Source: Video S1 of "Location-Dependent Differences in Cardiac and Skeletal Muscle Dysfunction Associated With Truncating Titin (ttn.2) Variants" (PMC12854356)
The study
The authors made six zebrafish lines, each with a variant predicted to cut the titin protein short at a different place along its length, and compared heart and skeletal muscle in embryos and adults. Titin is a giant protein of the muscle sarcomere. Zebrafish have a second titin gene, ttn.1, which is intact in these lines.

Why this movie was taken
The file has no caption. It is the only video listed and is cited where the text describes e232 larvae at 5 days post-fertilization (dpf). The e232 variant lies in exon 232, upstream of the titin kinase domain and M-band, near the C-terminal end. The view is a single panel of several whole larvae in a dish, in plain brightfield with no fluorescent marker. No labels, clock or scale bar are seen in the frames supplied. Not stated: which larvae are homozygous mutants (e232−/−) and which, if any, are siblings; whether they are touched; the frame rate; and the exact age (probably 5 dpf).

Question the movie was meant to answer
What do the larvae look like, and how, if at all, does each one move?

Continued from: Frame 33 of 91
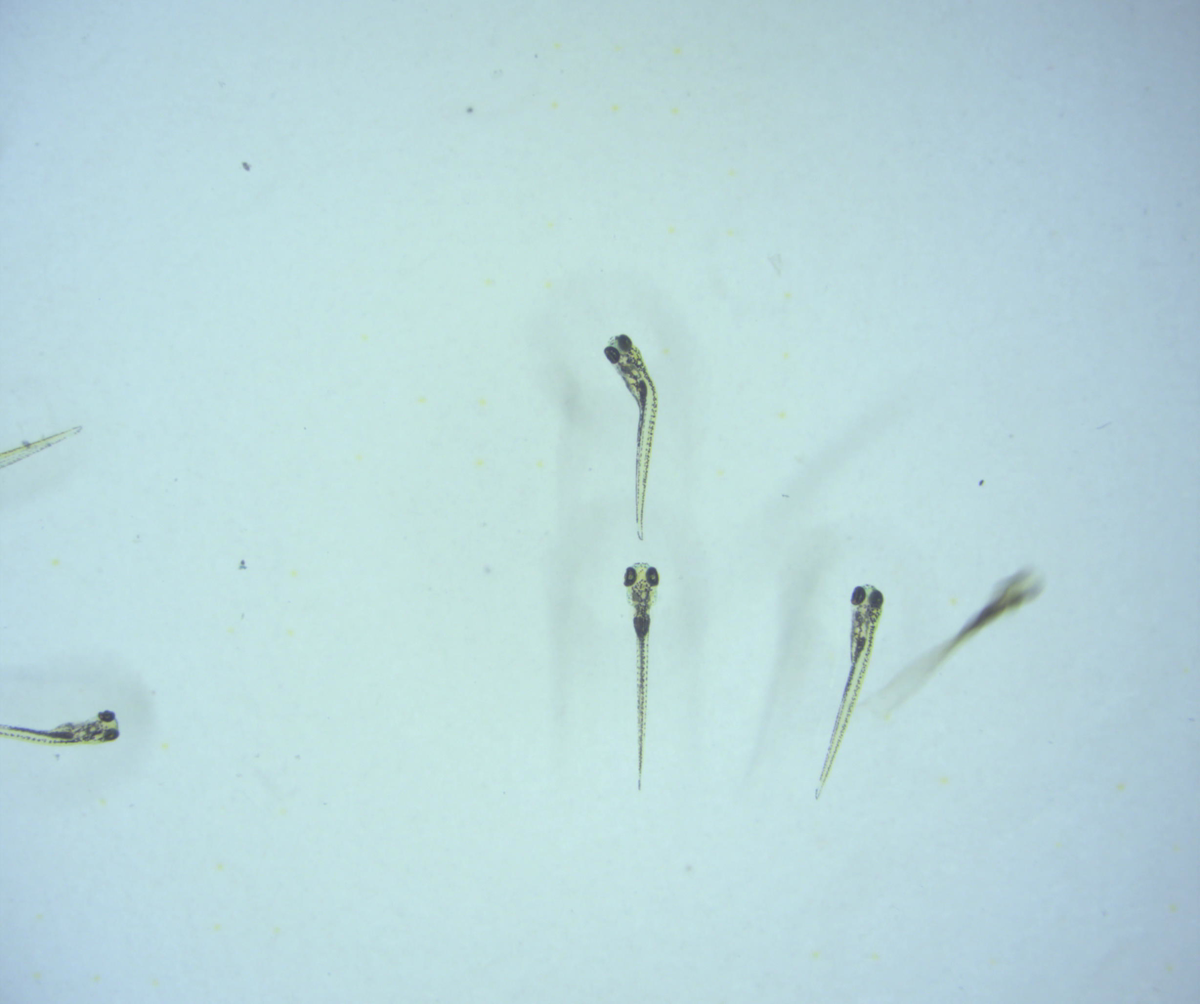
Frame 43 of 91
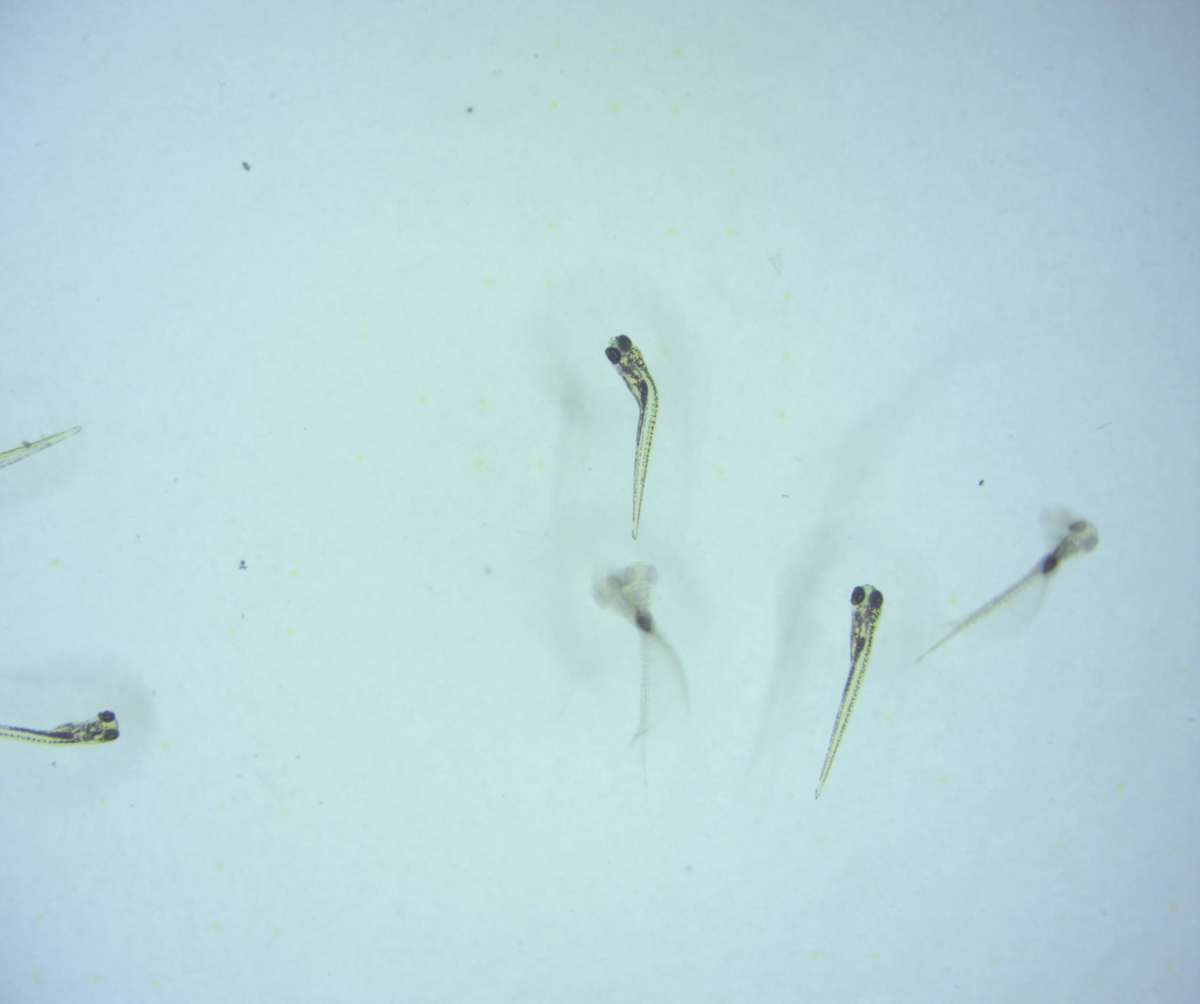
Both swimmers bend hard at nearly the same moment, so their trunk muscle still produces fast, one-sided contraction after several bouts. The lower one first glides to near rest, upright and straight, and both are quiet through frame 41. By frame 43 each head has swung to the fish's own left about a nearly fixed swim bladder, while the tail curves into the same left-concave arc. This fits left myotomes shortening together while the right ones stay relaxed. The straight resting outline persists beside the bent one, so the change is abrupt.

This synchrony revives the idea of a shared trigger, such as vibration, for this bout. The shape resembles a startle C-bend, which in other zebrafish work is often driven by Mauthner hindbrain neurons, but no stimulus is visible and two routine turns could coincide. The bent and rolled larvae show no matching response. If a stimulus reached them, sensing, motor drive or muscle could be failing; their stillness alone cannot say which.

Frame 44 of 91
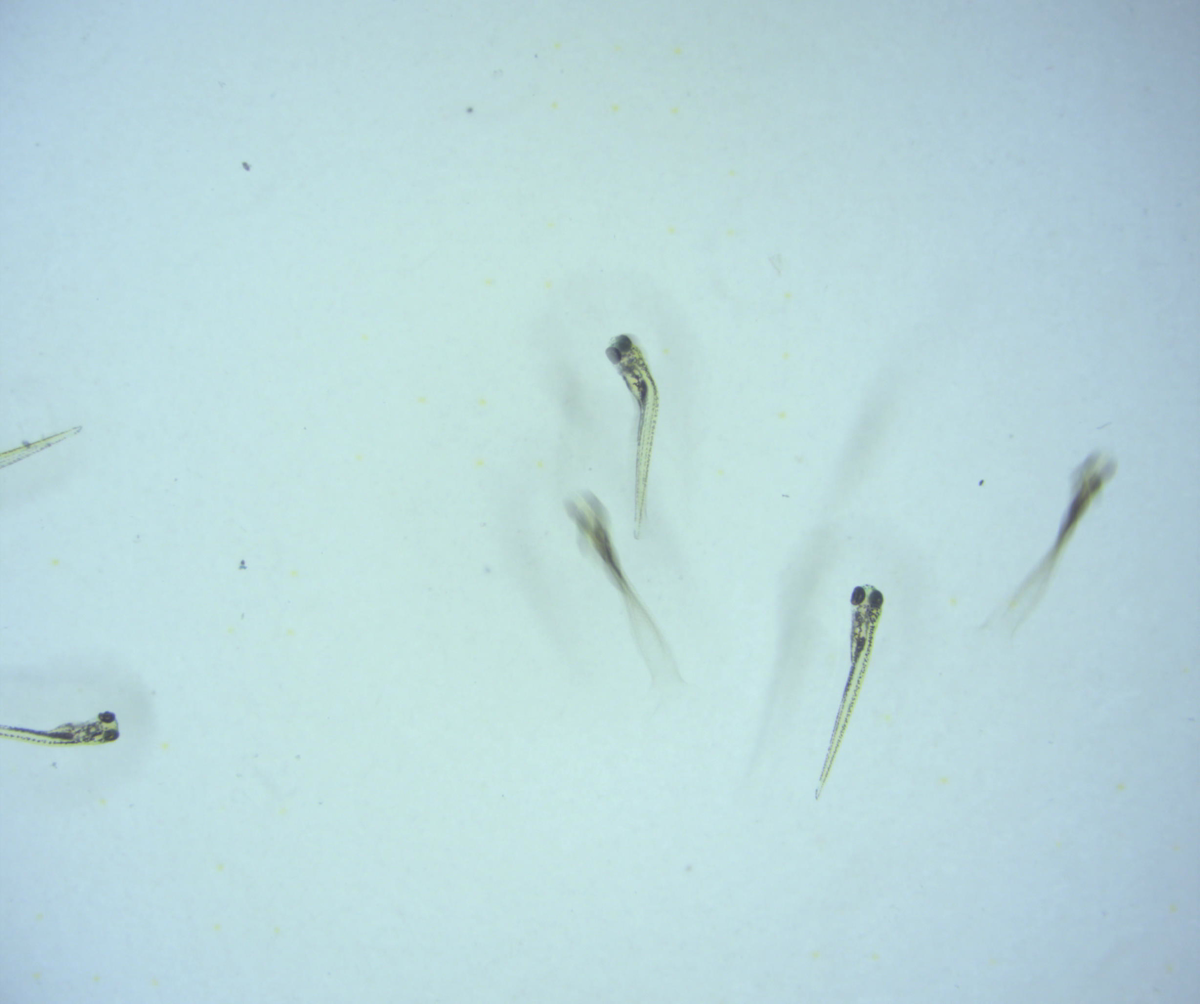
Both swimmers turn their one-sided bend into propulsion: after the left myotomes shorten, the spinal circuit starts alternating the two sides. By frame 44 each tail fans to both sides of a straightened trunk, and each fish has advanced roughly a quarter to a third of a body length on a heading about 20 to 25 degrees to its own left. A bend followed by strong swimming fits a startle escape, but the final turn is modest, so a routine turn with chance timing remains possible. Either way, their muscle switches from one-sided to alternating contraction within about one frame interval.

The bent larva now blurs faintly from head to tail, with a doubled tail outline, just as the upper swimmer sweeps past its tail. It keeps its bend and moves a frame after the swimmers' start, so the wake probably rocks it passively, though a weak response to flow or touch cannot be excluded. The rolled larva stays motionless and sharp.

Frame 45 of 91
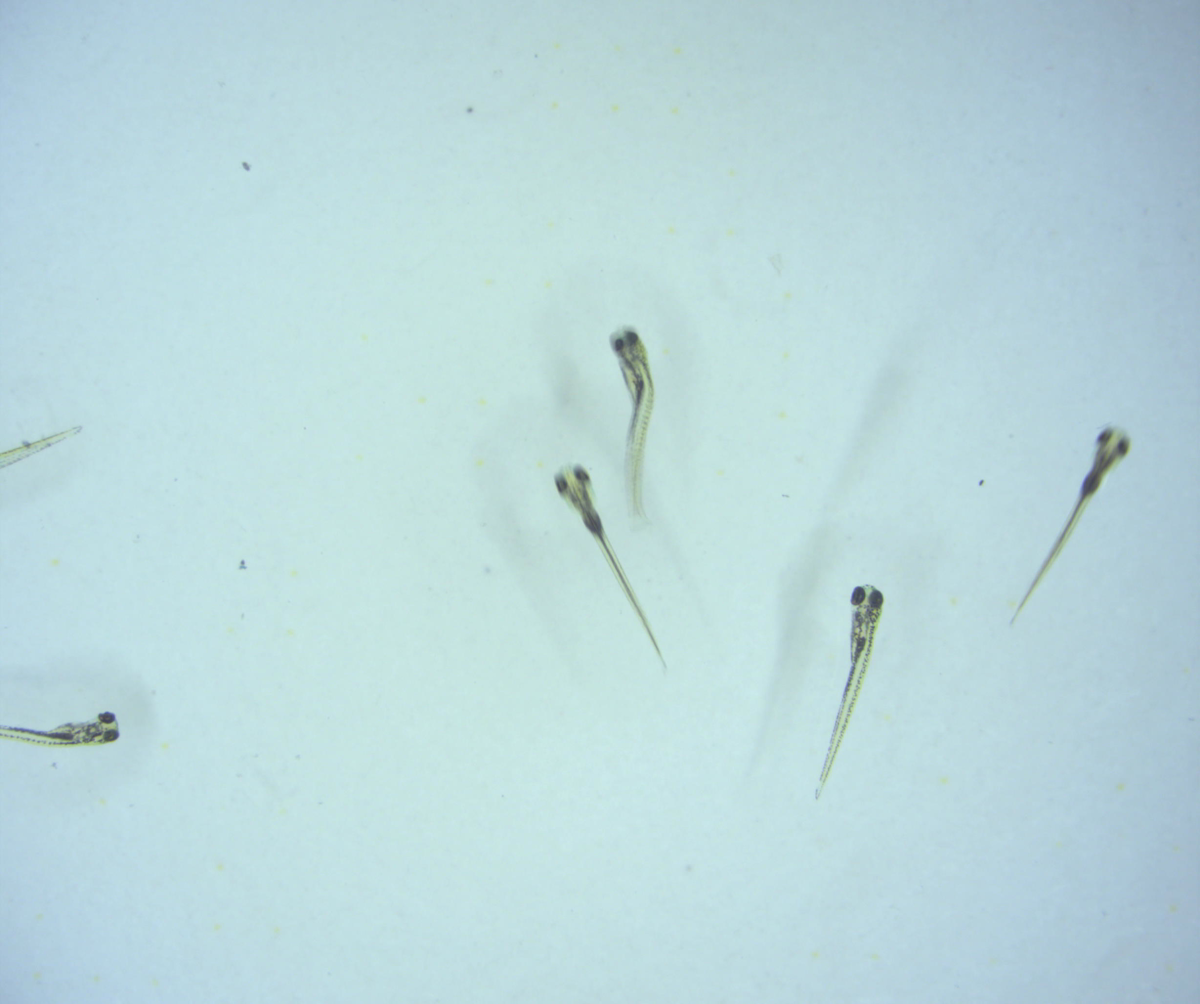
The bent larva probably now contracts its own trunk muscle, though weakly. By frame 45 its hind trunk curves into a shallow S, its tail tip blurs through several positions, and it creeps forward by less than a tenth of a body length. It also rolls partly toward upright, with its two eyes now more level. A wake could rock or carry it, but the new body curve and headward advance, continuing after the neighbouring swimmer's tail has stopped fanning, favour active myotomes. My passive reading of frame 44 therefore looks less secure. If the effort is active, excitation and contraction persist in this fish but yield little thrust; weak sarcomeres, low motor drive and the drag of the neck bend could each explain that.

Both swimmers have stopped beating and probably glide, each straight and upright and roughly a sixth of a body length further on. The rolled larva remains still.

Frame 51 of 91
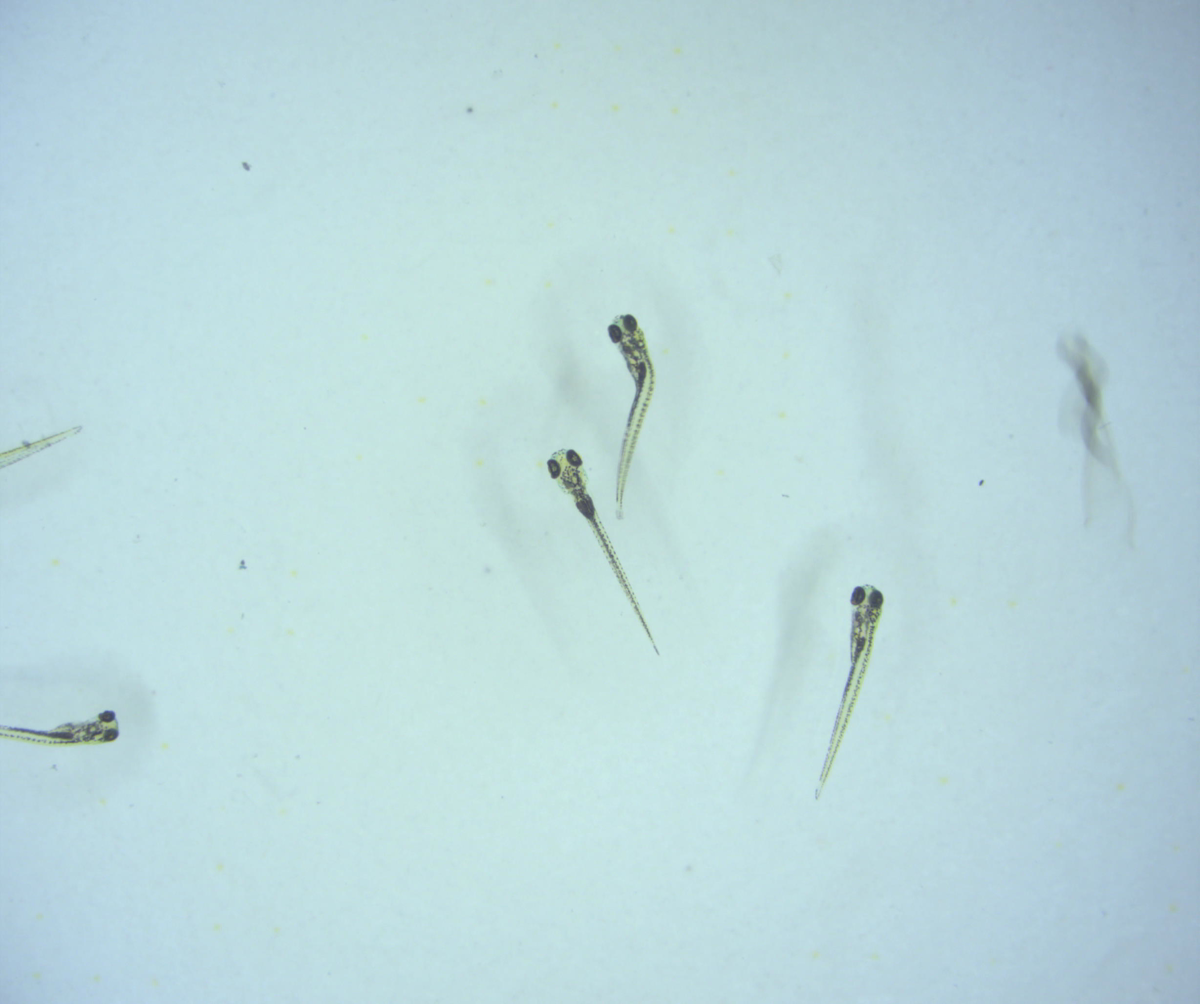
The bent larva starts another effort of its own, in the same frame as a strong bout by the distant lower swimmer. Its earlier effort ends first: the shallow S relaxes, the tail sharpens over two or three frames, and by frames 48-50 it lies still, about a tenth of a body length ahead of where it began, with the neck bend intact and its eyes still somewhat more level. Then in frame 51 its hind trunk and tail tip blur sideways while the head stays sharp. The upper swimmer beside it is still and straight in that frame, so a neighbour's wake cannot explain this; motor drive reaching its myotomes is the likelier cause.

The lower swimmer glides in shrinking steps after frame 45, upright and almost still by frame 50. By frame 51 its heading has swung roughly 40 degrees to its own left, it has advanced about 0.4 body length, and its tail appears in two separated arcs. This fits stronger left-side contraction followed by alternation, though both fall within one frame interval. It is about two body lengths from the bent larva, so their joint start may be chance or a shared cue such as vibration. The rolled larva remains motionless.

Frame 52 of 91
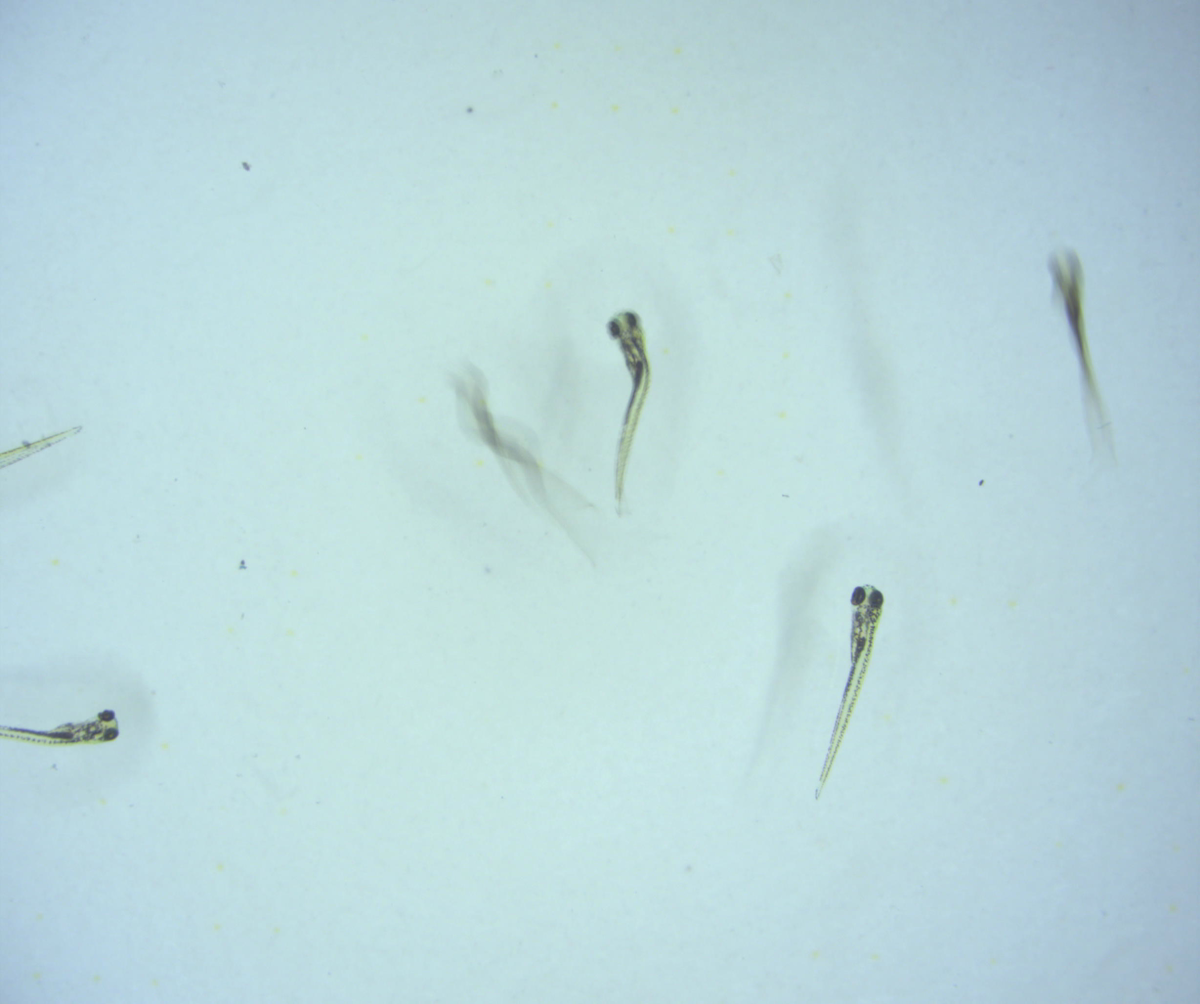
The upper swimmer now fires its own bout, switching in one frame interval from a still, straight rest to left-right alternation. By frame 52 it has advanced roughly half a body length, veering about 10 degrees to its left, and its trunk and tail appear as crossing, separated arcs, so the myotomes shortened on both sides within a single exposure. It starts one frame after both the lower swimmer and the bent larva. A shared cue with different delays could explain the sequence, or the bent larva's movement could have prompted its neighbour; spontaneous timing is also possible.

The bent larva's effort spreads from the hind trunk to the whole fish: in frame 52 it blurs from head to tail, though its neck bend holds. The upper swimmer's tail sweeps close by, so wake may add to the motion, but it cannot have started movement that was already visible a frame earlier. The lower swimmer keeps its new heading and gains about 0.4 body length; its smear narrows, probably because its tail beat is shrinking toward a glide. The rolled larva stays still.

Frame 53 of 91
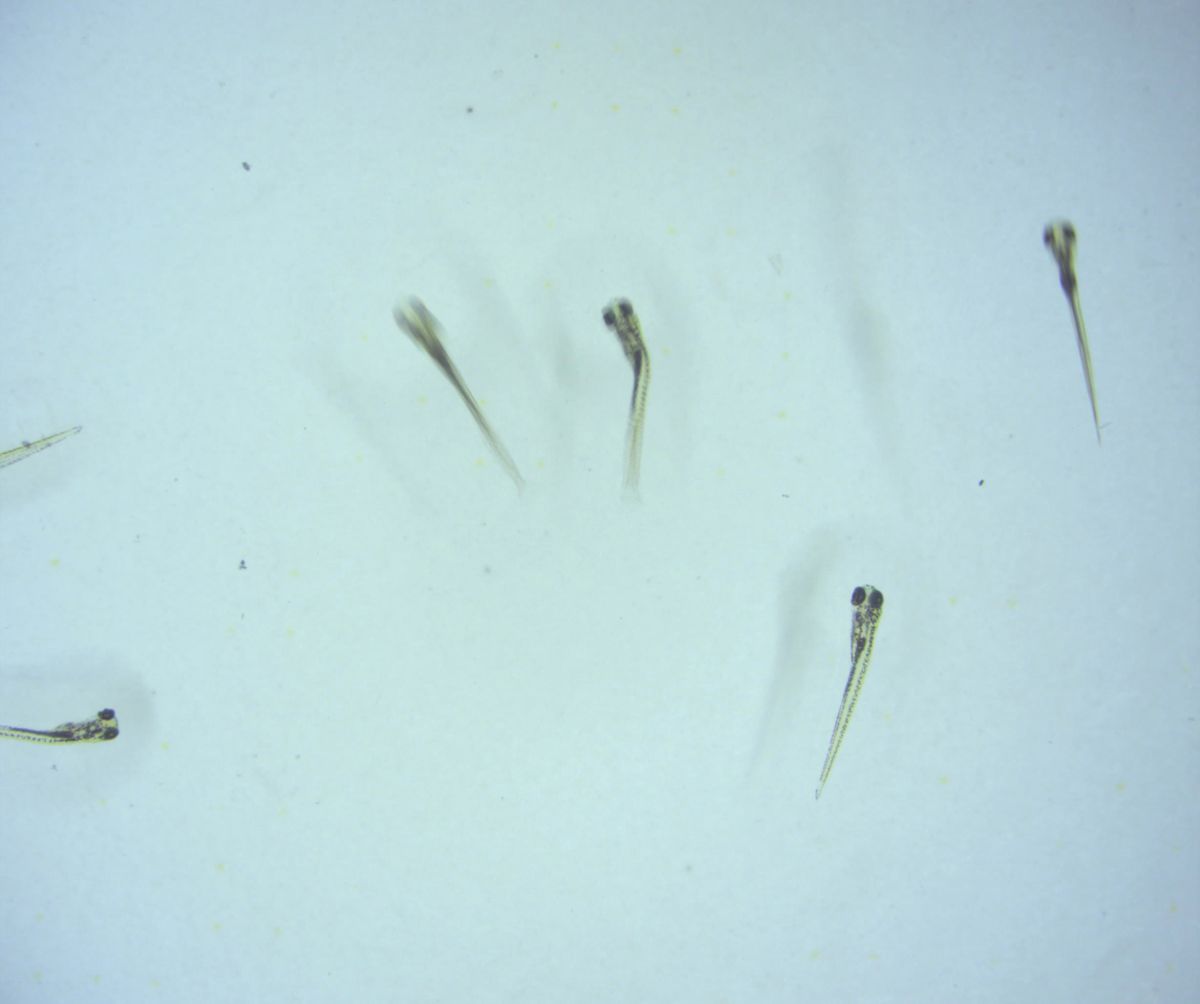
The bent larva is now beating its own tail, with left and right myotomes probably alternating weakly. Its hind trunk fans to both sides, widening toward the tip more than in frame 52, and the whole fish creeps headward by less than a tenth of a body length while the bend behind the head holds. This is the third frame of an effort that began before the upper swimmer moved, and that swimmer's tail has already moved away and straightened, so wake explains it poorly. Muscle that moves the tail but gains little thrust fits weak force, though low motor drive and drag from the bend remain alternatives. Because this effort preceded its neighbour's bout, it need not have been triggered by the neighbour's flow; spontaneous drive or a cue shared with the lower swimmer fits better.

The upper swimmer gains roughly another 0.4 body length with its tail nearly straight, so its beat is shrinking. The lower swimmer glides, straight and slowing. The rolled larva stays still.

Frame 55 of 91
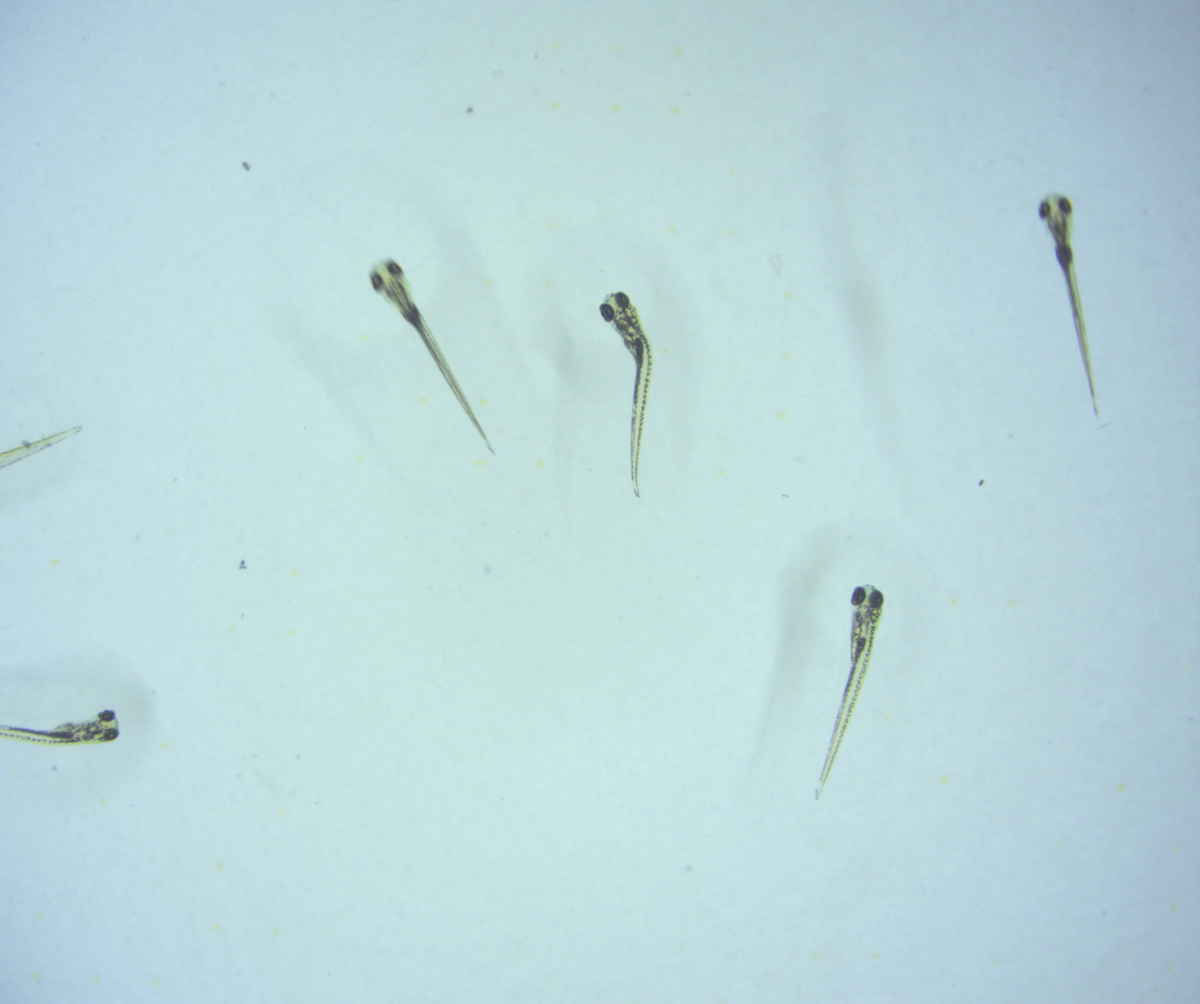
The bent larva ends its third effort after about three frames: motor drive to its trunk stops and the myotomes relax. Its hind trunk, which fanned to both sides at frame 53, is a single outline by frame 54, with the tail tip curled to one side, and sharp by frame 55. The whole effort has carried it headward about a tenth of a body length, only about a twentieth of it since frame 53, with almost no glide. The neck bend is still there, although its eyes are again further apart, so the beat also tipped it a little toward upright. This fish can therefore contract and relax its trunk muscle repeatedly, but it never builds much speed. Weak sarcomeres would fit, as would low drive, drag from the bend, or friction if it lies on the bottom.

The upper swimmer shows what a stronger bout leaves behind. With its tail straight and no longer fanning, it still coasts roughly a fifth of a body length in shrinking steps, upright. The lower swimmer glides about half as far, nearer the end of its slowdown. The rolled larva stays motionless, which still does not distinguish rest from weakness.

